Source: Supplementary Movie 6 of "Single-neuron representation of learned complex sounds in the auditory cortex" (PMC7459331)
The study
The authors train head-fixed mice to associate brief sounds with water, then use two-photon calcium imaging and single-cell electrical recording in the awake animals to ask how individual layer 2/3 neurons of the primary auditory cortex respond to sounds after training.

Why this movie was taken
It shows an example from a mouse trained with two chords, each made of four pure tones (chord 1: 2.0-4.9 kHz; chord 2: 8.9-21.9 kHz), and tested with the chords and their single tones. Cells are loaded with the calcium dye Cal-520 (brighter when calcium rises). Top: two-photon image of layer 2/3 neurons, scale bar 20 µm; a white square marks one cell. Bottom: that cell's calcium trace (vertical bar 200% Δf/f), three consecutive trials per sound. The label at left names the sound (e.g. Chord1; 21k, presumably the 21.9 kHz tone). Each light blue vertical line marks a 50 ms sound. The red clock is in seconds and seems to restart with each sound.

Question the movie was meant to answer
How does the marked cell's calcium signal behave when each chord and each single tone is played?

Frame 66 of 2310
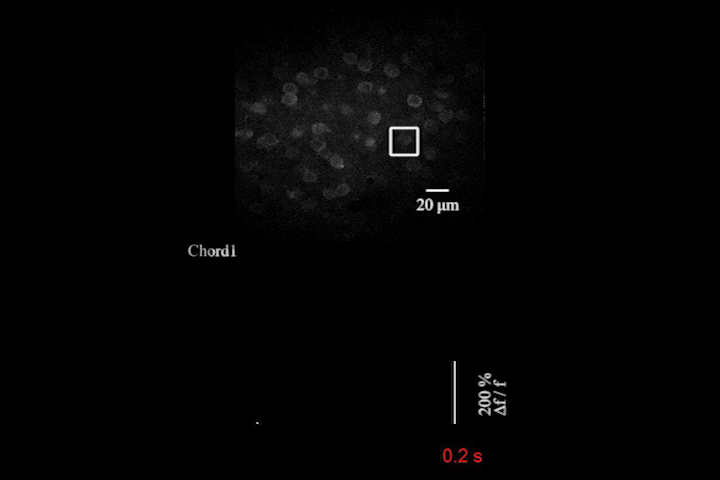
The marked cell is one of dozens of layer 2/3 neurons in the auditory cortex of an awake, trained mouse, and at this moment it is near rest. Most cells in this layer are pyramidal neurons, which combine sound-driven input relayed through thalamus and layer 4 with input from neighbouring and distant cortex. When such a neuron fires, voltage-gated channels admit calcium and Cal-520 brightens; the signal rises within tens of milliseconds but fades over hundreds as calcium is pumped out and buffered, so it reports spikes, especially bursts, more slowly than they occur. In other studies of awake auditory cortex, layer 2/3 firing is sparse, with many cells silent to any given sound.

The experiment asks whether this cell responds to a learned chord, to its single tones, or to both. A cell that simply relayed one frequency should answer that tone alone; a cell tuned to the combination might need the whole chord.

Chord 1 is named, but at 0.2 s no sound marker has appeared and the trace is only a starting point. The marked soma is barely brighter than the surrounding neuropil, consistent with low resting calcium. Brighter neighbours are not necessarily active, since dye loading and depth also differ between cells.

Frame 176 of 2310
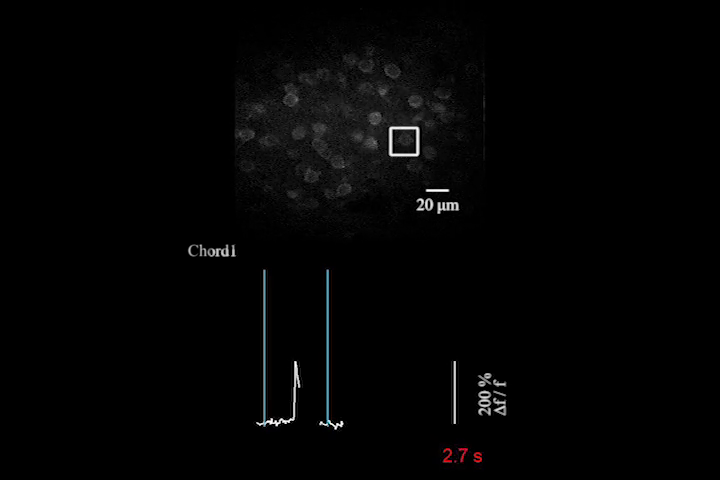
The marked neuron fires strongly once, but not in answer to chord 1. In the first trial its calcium stays flat for about 3.5 s after the sound, then jumps abruptly by roughly 200% Δf/f and has begun to fall when the trial ends. In the second trial it is still at baseline about 1.7 s after the chord. A response carried through thalamus and cortex would normally begin within tens to a few hundred milliseconds, so this late event is probably spontaneous or tied to something unrecorded here, such as movement.

The steep rise suggests a burst rather than a single spike, though Cal-520 cannot give the count. The soma brightened with the trace, and so did a neighbour nearby, hinting at shared cortical drive. The event is still useful: the cell is healthy, well loaded and able to fire, so its silence after the chord is informative.

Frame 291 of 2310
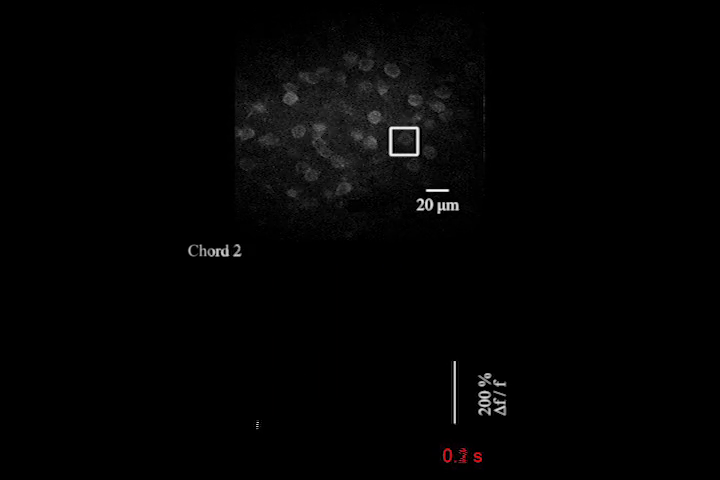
The marked neuron stays silent through the rest of the chord 1 block. After the second and third presentations its calcium remains within baseline noise, with neither a prompt rise nor a repeat of the late jump from trial one. That lack of repetition strengthens the view that the earlier burst was not evoked by the chord.

Chord 1 may lie outside the cell's effective tuning, or its excitation may be too weak, or too well matched by inhibition, to reach threshold. Somatic Cal-520 mostly reports spiking, so subthreshold synaptic input could still be arriving, and an isolated spike might be lost in the noise.

About 3 s after the third chord, a nearby neuron brightens transiently while the marked cell stays flat. Local activity therefore does not always recruit this cell, even if shared drive contributed earlier.

The chord 2 block is just starting, with no sound marker yet, so the cell's response to those higher frequencies is still untested.

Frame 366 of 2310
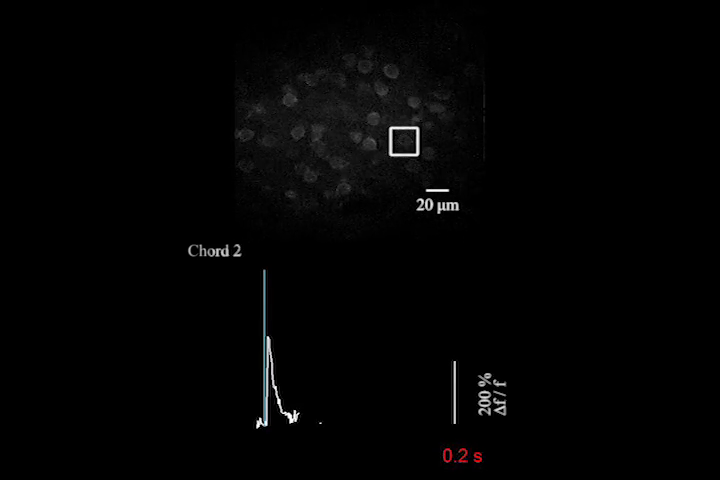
The marked neuron fires promptly and strongly after its first chord 2. Its calcium is at baseline when the sound arrives, leaps by about 280% Δf/f within roughly half a second, and has already lost about half that rise by 2 s on the clock. This timing fits sound-evoked input far better than the late event in the chord 1 block did.

The tall, single-peaked transient suggests a brief burst, probably triggered when synchronous excitation from the chord outruns inhibition. Calcium then falls smoothly back toward baseline by about 4 s with no second jump, as expected if firing stops soon and pumps and buffers clear the calcium.

The cell is not alone. Two other neurons, about 45 and 75 µm away, brighten at nearly the same time, and the neuropil rises by roughly 10%, so chord 2 probably drives a small part of this network.

The cell thus appears to favour chord 2 over chord 1, but one trial cannot exclude a well-timed spontaneous burst. The second trial has only begun. Even a reliable response would leave open whether one high tone is enough or the combination is needed.

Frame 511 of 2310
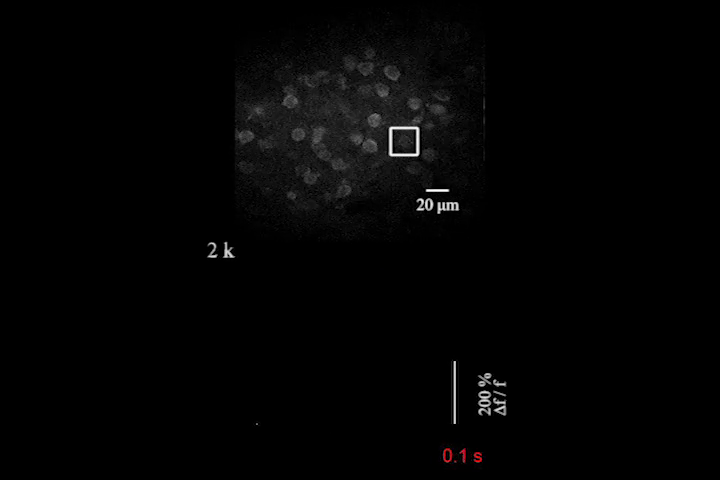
The marked neuron answers chord 2 on all three presentations, so a well-timed spontaneous burst no longer explains the first response. The second chord evokes about 460% Δf/f and the third about 160%, against about 280% in the first, each rising promptly and decaying over the next seconds.

The cell responds reliably but with variable strength, probably because the number of spikes per burst changes with fluctuating arousal, ongoing cortical activity and inhibition. Simple fatigue does not fit, since the second response is the largest; that peak also shows the first had not saturated the dye.

The neighbours divide into steady and occasional partners. Two neurons, about 45 and 75 µm away, brighten promptly after all three chords. A closer one, about 35 µm away, joins only after the second, and a more distant one flares only weakly until the third. The neuropil rises by about 9-21% each time. Chord 2 thus seems to recruit a small core of cells plus a changing remainder.

The 2 kHz block, a chord 1 component, is just starting with the soma dim again and no sound yet. Chord 2's own tones are still untested.

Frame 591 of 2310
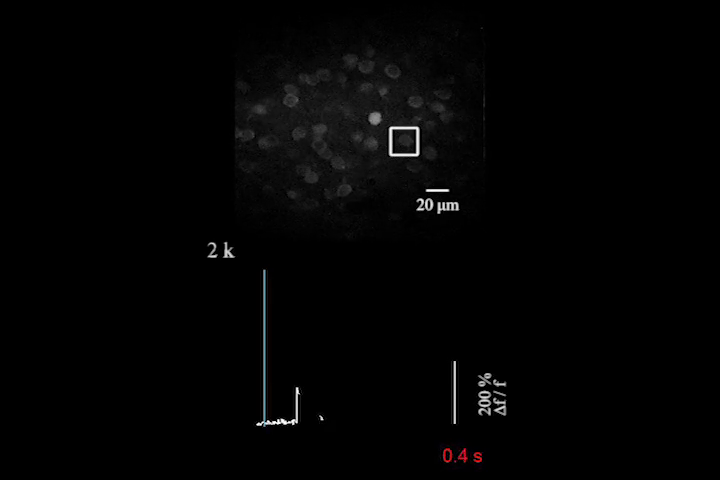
The marked neuron does not answer the first 2 kHz tone, yet it fires later in the same trial. Calcium stays at baseline for nearly 4 s after the sound, then jumps by about 110% Δf/f just before the trial ends, much as it did after the first chord 1. Two such late events make spontaneous or state-linked firing the likelier source, since a 50 ms tone should drive cortex within a few hundred milliseconds. The soma brightens while the tissue stays still, so this is firing and not a change of focus.

The second trial opens slightly above baseline and falling, probably residual calcium from that burst. At 0.4 s, before any second tone, one close neighbour is strongly bright and already fading, so it too fired without a sound, in the unshown gap between trials. The somata have shifted by about a micrometre across that gap, which hints that the mouse may have moved.

Chord 2 remains the only sound with time-locked responses; one 2 kHz trial is too few to rule out tuning to that tone.

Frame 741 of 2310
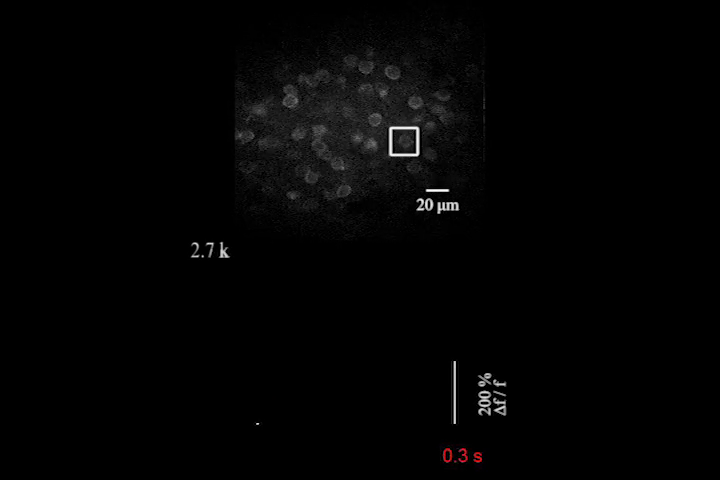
The marked neuron gives no prompt response to any of the three 2 kHz tones, so this chord 1 component does not reliably drive it to fire. In the second trial calcium keeps falling through the tone and levels off below the zero line. That smooth decay fits residual calcium from a burst before the trial. The dip is probably not inhibition: if baseline was taken from the still-elevated start of the trial, true rest would read as negative. The decay could, however, mask a very small response.

In the third trial the cell stays flat past the tone, then fires weakly about 2 s later, rising roughly 60% Δf/f and quickly subsiding. Another neuron, about 35 µm away, brightens by about half at the same moment. The scattered timing of these late events, here and after chord 1, and the shared firing fit common ongoing drive better than an evoked response.

Shared drive is not fixed, though. The bright neighbour of trial two fades and fires again about 2 s after the tone while the marked cell stays quiet, so different partners join at different times. The 2.7 kHz block has only begun.

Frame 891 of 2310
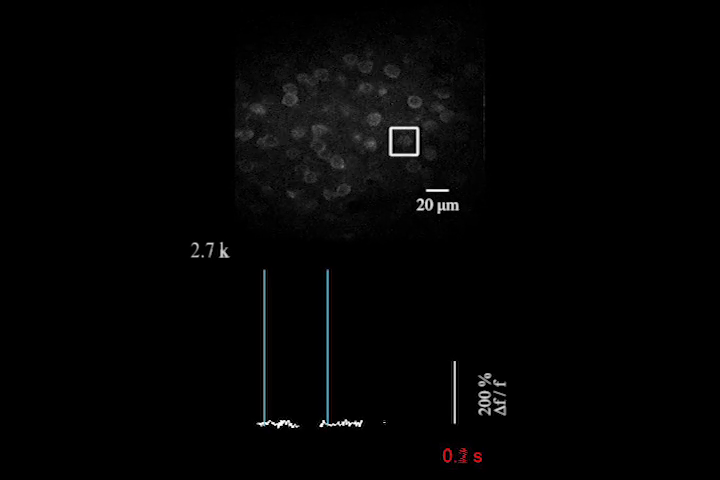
The marked neuron stays silent through two 2.7 kHz trials, so a second chord 1 component also fails to drive it so far. Its calcium only flickers by roughly 10-20% Δf/f around baseline after each tone, far below the 160-460% that chord 2 evoked. This is a cleaner test than the second 2 kHz trial, because no residual calcium from an earlier burst could mask a small response. Subthreshold input or a lone spike could still go undetected.

The cell also produces no late burst in either trial. Its apparently spontaneous firing is therefore irregular, not a delayed response that follows every sound. The network is not silent meanwhile: in the first trial a few distant neurons, more than 100 µm away, brighten at scattered times, one of them before the tone, and the marked cell does not join them.

The third trial has just begun at about 0.2 s, before its tone. Silence to low tones fits silence to chord 1, but cannot yet separate high-frequency tuning from a need for the whole of chord 2.

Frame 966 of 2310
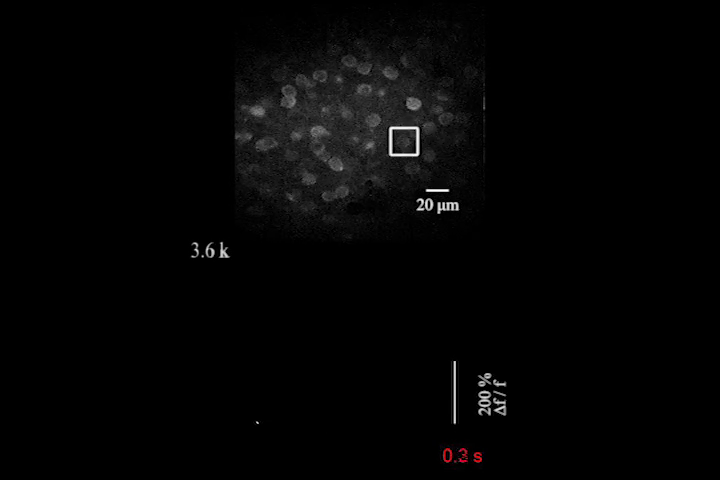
The marked neuron also stays silent after the third 2.7 kHz tone, so this chord 1 component fails to drive detectable firing in all three trials. Its calcium slips perhaps 10-20% Δf/f below zero around the tone and stays near there to the end of the trial, with no late burst. The dip should not be read as tone-evoked inhibition: it is about as small as the baseline flicker, and a cell that is barely firing has little calcium signal left to lose. A slightly high starting baseline or slight brain motion could explain it.

As the 3.6 kHz block opens, the whole field, neuropil included, looks brighter than at the end of the last block and the somata have shifted slightly. Most of that is probably a change in display or focus between trials. The neuron just above the marked cell brightens more than its surroundings, so it has probably fired shortly before the trial began, while the marked soma stays dim. Two of chord 1's four tones have now failed to evoke a prompt response, in keeping with the cell's silence to the chord itself.

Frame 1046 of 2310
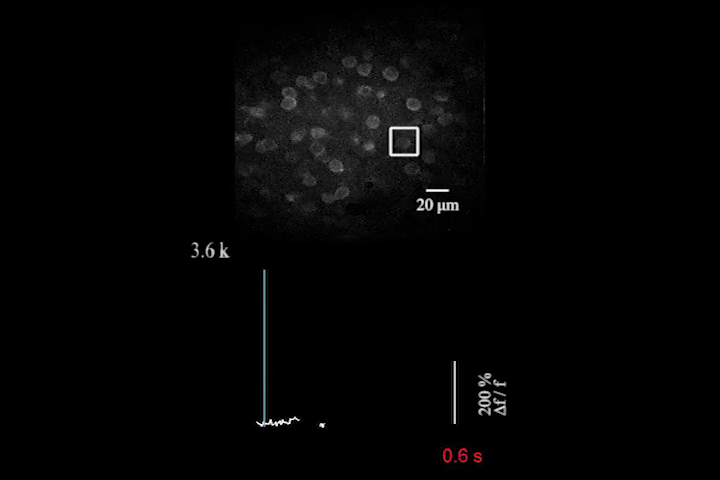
The marked neuron stays silent after the first 3.6 kHz tone, so a third component of chord 1 has failed, on one trial, to drive detectable firing. Its calcium shows only baseline flicker for the first few seconds after the sound, then creeps up by about 15-20% Δf/f at the end of the trial. That creep is too late and gradual to be a tone-evoked burst. It lacks the steep rise of this cell's earlier spontaneous events and could be an isolated spike, neuropil signal or slight drift.

The neighbour just above the marked cell behaves like a neuron that fired before the trial. It opens bright, loses about a quarter of its signal by 2 s after the tone, levels off, and then brightens sharply again about 3.8 s after the tone. That decay has the time course of calcium being cleared, and neither event is locked to the sound. The marked cell's late creep comes at about the time of the second one, so weak shared drive is possible.

The second trial is only at 0.6 s, near baseline and before its tone.

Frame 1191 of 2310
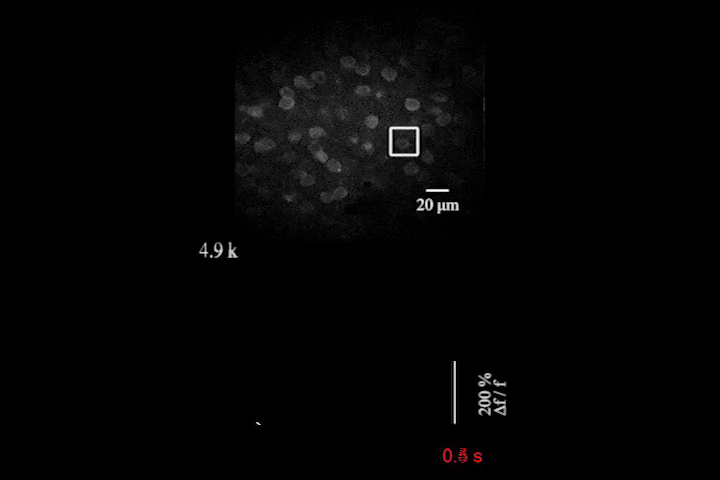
The marked neuron stays silent promptly after the second and third 3.6 kHz tones, so a third chord 1 component fails to evoke a time-locked burst in any of its three trials. It does fire once, late. In the third trial calcium holds nearly level for more than 3.5 s after the tone, then jumps by about 50% Δf/f at the very last moment shown. The soma brightens with the trace and the tissue stays still, so this is firing, cut off by the end of the trial.

The delay matches the cell's late events after chord 1 and 2 kHz and is far too long for a 50 ms tone. The neuropil brightens at the same instant and most other somata rise only a little, so a pulse of ongoing cortical input is a likely trigger. The cell's irregular background firing has therefore continued.

The 4.9 kHz block has begun, but its first tone has not sounded. This test is still informative despite the silence to chord 1: in other auditory cortex neurons, inhibition from added frequencies can suppress a response that one tone alone evokes. It is also the chord 1 component closest to chord 2's range.

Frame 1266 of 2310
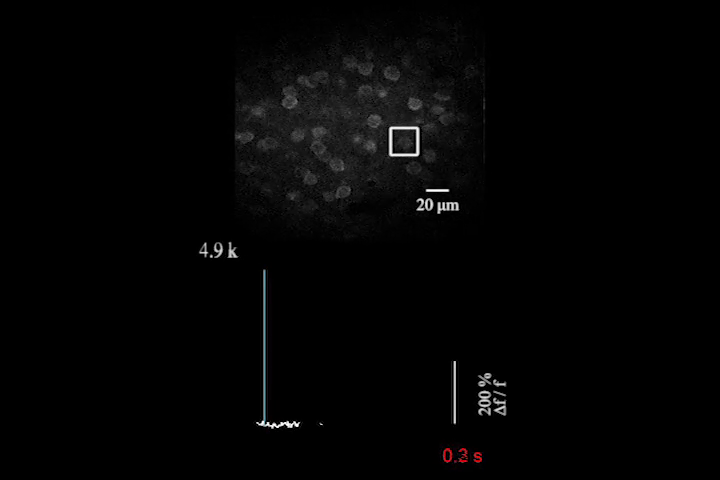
The marked neuron stays silent after the first 4.9 kHz tone, so every component of chord 1 has now been tested at least once without a prompt burst. Its calcium wavers by roughly 10% Δf/f around baseline from the tone to the end of the trial, with neither a sound-locked rise nor a late spontaneous jump, and the soma stays dim.

About 2.4 s after the tone the network around it does become active: the neuropil and several somata, including two close neighbours, brighten together by roughly 30-40%. The marked cell does not follow, so a shared wave of activity does not always bring it to threshold.

This trial weakens the idea that 4.9 kHz drives the cell but is normally masked by inhibition when the whole chord plays. More likely, low frequencies bring this cell too little excitation to reach threshold, although subthreshold input and single spikes remain hidden from the dye.

The second trial is only at about 0.2 s, before its tone. Because chord 2's response varied severalfold between trials, a weaker tone response could fail sometimes, so the two repeats still matter. Chord 2's own tones remain the decisive test.

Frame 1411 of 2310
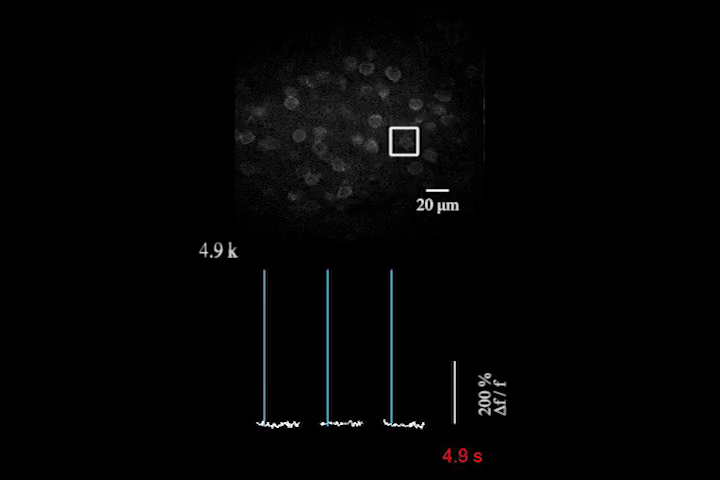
The marked neuron stays silent after the second and third 4.9 kHz tones, so none of chord 1's four components evokes a detectable prompt burst in three trials each. Its calcium stays level through the second trial. In the third it slips by roughly 10-20% Δf/f, but the fall starts before the tone, so it is not sound-evoked inhibition and more likely reflects a slightly high starting baseline.

One neighbour, roughly 35 µm away, does fire in the second trial: its soma is unremarkable about 1 s after the tone, clearly brighter by about 2.2 s, and dim again in the third trial. A different close neighbour opens the third trial bright and fades through the tone, so it fired in the gap. Both fit ongoing activity, and neither recruits the marked cell.

The surrounding neuropil, which sums many axons and dendrites, shows no consistent prompt rise after the twelve low tones, against about 9-21% after chord 2. That makes weak low-frequency drive to this patch a simpler explanation than masking within the chord. Whether chord 2 works through one high tone or through the combination is still open.

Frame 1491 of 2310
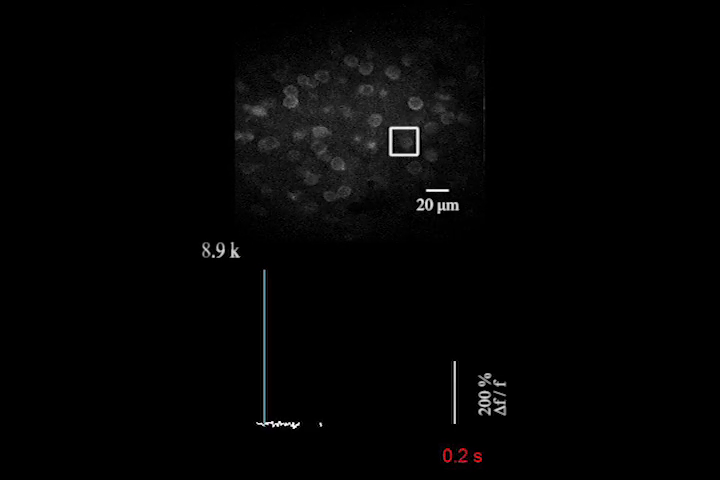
The marked neuron stays silent after the first 8.9 kHz tone, the first test of one of chord 2's own components. Its calcium holds within about 10-20% Δf/f of baseline from the tone to the end of the trial, where chord 2 evoked 160-460%, and its soma remains dim.

The tone does reach this patch of cortex. The neuropil rises by about 10%, and the two neurons that answered every chord 2 brighten within about 0.3 s, one by roughly half and the other by about a third. Those cells may inherit part of their chord response from this tone; the marked cell does not show that.

Its silence suggests that the lowest chord 2 tone gives it too little excitation by itself, but the chord response varied enough that one failure is weak evidence. The burst could still come from one of the three higher tones, or from several inputs summing within a brief window to cross threshold.

As the second trial opens, before its tone, some somata brighten and others fade as their outlines shift, so a change of focal plane explains this better than firing.

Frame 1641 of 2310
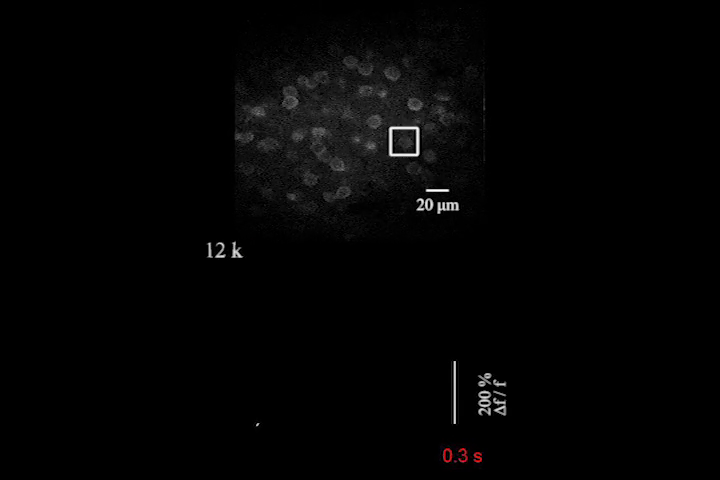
The marked neuron gives no prompt burst to the second or third 8.9 kHz tone, so chord 2's lowest component fails in all three trials. In the second trial calcium stays near baseline and creeps up only about 10-20% Δf/f toward the end, too late and gradual to be a tone-evoked burst.

The third trial opens with calcium about 30% above zero and the soma visibly brighter. The signal is already falling before the tone, then levels off about 40% below zero as the soma dims. The cell probably fired just before this trial, in the unshown gap, and was still clearing calcium. As in the second 2 kHz trial, an elevated baseline would explain the negative values better than inhibition. This decay could hide a small response, but not a burst of the size chord 2 evoked.

So 8.9 kHz alone does not account for the chord response, although it is heard locally: the neuron about 75 µm away that followed every chord 2 brightens by roughly a third within 0.8 s of both tones, and the neuropil by about 6-8%. The 12 kHz block has started, with no tone yet.

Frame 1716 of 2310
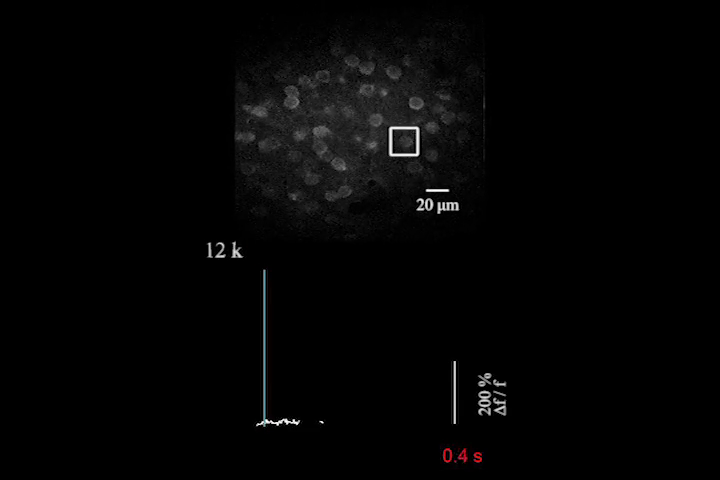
The marked neuron stays silent after the first 12 kHz tone, so a second component of chord 2 fails to evoke a burst, though so far on one trial only. Its calcium drifts up by about 10% Δf/f, starting before the tone, then flickers within roughly 10-20% of baseline until the trial ends. The cell starts this trial without the residual calcium that clouded the third 8.9 kHz trial, so a burst like those evoked by chord 2 would have been obvious.

The network around it does respond. Within about 0.3 s of the tone the neuropil rises by roughly 15% and several somata, including two within about 45 µm, brighten by about a third. The tone therefore probably brings input to this patch, and the marked cell either receives little of it or stays below threshold. About 2.5 s after the tone the neuropil and some other somata brighten again, this time more like ongoing activity, and the marked cell's calcium does not follow.

Drive from one of the two higher tones, or summation across tones, remains possible. The second trial is only at 0.4 s, before its tone.

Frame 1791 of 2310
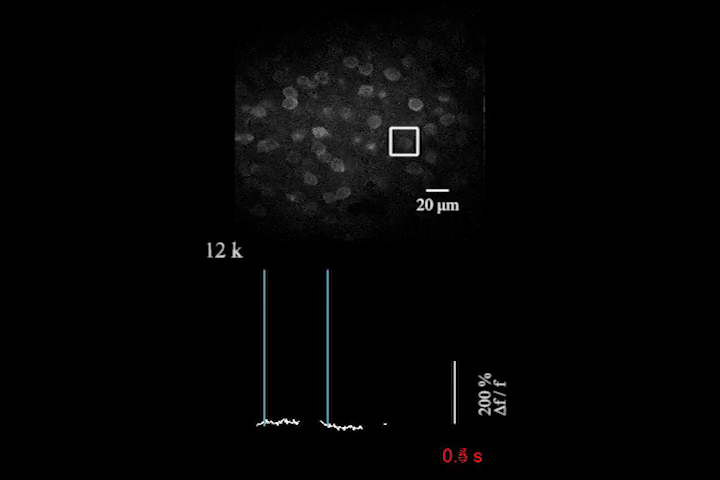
The marked neuron stays silent after the second 12 kHz tone, so this chord 2 component has now failed twice to evoke a burst. Its calcium slips by roughly 20% Δf/f, but the fall begins before the tone and then levels off just below zero to the end of the trial, with no late spontaneous burst. Tone-evoked inhibition is therefore unlikely. The cell may be clearing a little residual calcium at the start, or slight tissue movement may have changed how much of its soma is sampled, since the surrounding somata also shift a little.

The failure adds modest weight to the idea that single mid-range tones bring this cell too little excitation to reach firing threshold, even though chord 2 does so reliably. The surrounding network shows no clear flare either. The third trial has just opened near baseline, before its tone, and the higher chord 2 tones remain untested.

